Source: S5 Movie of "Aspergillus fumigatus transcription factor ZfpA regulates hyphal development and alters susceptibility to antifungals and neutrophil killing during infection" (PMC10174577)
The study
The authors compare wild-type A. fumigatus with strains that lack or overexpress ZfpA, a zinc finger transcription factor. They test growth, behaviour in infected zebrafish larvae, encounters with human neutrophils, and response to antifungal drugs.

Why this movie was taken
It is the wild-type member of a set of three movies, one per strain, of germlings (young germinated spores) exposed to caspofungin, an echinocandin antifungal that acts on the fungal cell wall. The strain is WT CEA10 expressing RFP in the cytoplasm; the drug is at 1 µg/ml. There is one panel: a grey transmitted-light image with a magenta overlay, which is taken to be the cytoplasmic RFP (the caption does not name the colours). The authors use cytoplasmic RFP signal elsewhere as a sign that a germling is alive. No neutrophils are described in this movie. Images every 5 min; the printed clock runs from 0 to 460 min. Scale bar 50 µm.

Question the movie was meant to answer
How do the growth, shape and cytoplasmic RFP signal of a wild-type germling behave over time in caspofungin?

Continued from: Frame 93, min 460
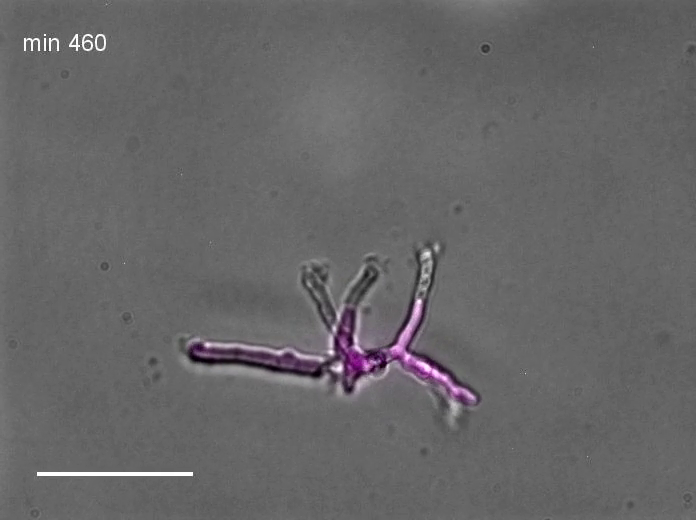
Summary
The germling grows by adding wall at its tips, where turgor stretches newly made material. Caspofungin blocks β-1,3-glucan synthesis, so that wall should be weak. For over four hours the cell nevertheless kept growing: a second germ tube emerged opposite the first (10–55 min), the main tip forked (55–115), and a lateral branch formed beside the conidium (145–230), later showing two tips. RFP showed no leakage.

Lysis then came in steps: the second tube's end at 265 min, the conidium and upper fork branch from 285, the lower branch and a short projection at 335, and the lateral branches at 375 and 440. Sharp RFP boundaries beside empty shells suggest that plugged septa sealed off survivors, although no plug was resolved and septa show at most as faint crosslines. Surviving compartments recovered: RFP returned to the second tube's shell from about 285, a branch grew beside the lower shell from about 335, RFP advanced inside the upper fork's shell by about 9 µm (375–460), and the stem put out a small projection beside the dead conidium (from about 410–420). At 460 several compartments kept RFP.

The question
Growth became patchy after lysis began but did not stop. The germling became short and branched (115, 230), and every apex established before the first lysis eventually burst. RFP was lost abruptly in some compartments and gradually in others, yet persisted elsewhere to the end (285, 335, 375, 440, 460). Recovery of the second tube is clearest between 275 and 375, and regrowth in the upper fork between 375 and 460.

The movie answers this clearly for one germling, but only partly for wild type generally: there is no untreated control, RFP retention does not prove viability, and drift or tilt blurs small length changes. ZfpA's role needs the two companion strains: there, the overexpressing germling also becomes densely branched but keeps its RFP to 460, while the deletion strain makes longer, sparser hyphae that burst (around 355 for those in focus). Dense branching alone is therefore not a sign of damage, and one germling per strain cannot set lysis times.

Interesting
1. The second tube's burst end, about 24 µm long, regained RFP along its whole length: none was detectable at 265–280 min, about half the living compartment's level by 300 and four fifths by 335, although the conidium beside it was dead. That is faster than the tube's earlier growth of about 0.2 µm/min would allow. Other work describes both intrahyphal growth and "resuscitation", in which a lysed tip recovers its cytoplasm (PMC12884456). Refilling is clear; which route it took is open. Wall stains, a septal marker and a nuclear marker would test this.

2. Separate parts failed within the same five-minute interval (285, 335), and the stem's RFP focus shrank as the lateral branch burst (440). A pressure or mechanical shock may spread before septa seal. Confidence is low to moderate, since coincidence is possible. Imaging every second, with and without osmotic support or in a Woronin body mutant, would help.

3. Lysis began only after 260 min, then recurred. In pre-germinated hyphae perfused with 0.5 µg/ml, it began after 2.5 h on average (PMC12884456). Existing glucan or compensatory chitin may delay failure until weak wall accumulates. The delay is clear here, its cause a guess. Chitin staining over time, chitin synthase inhibition and many germlings would test it.

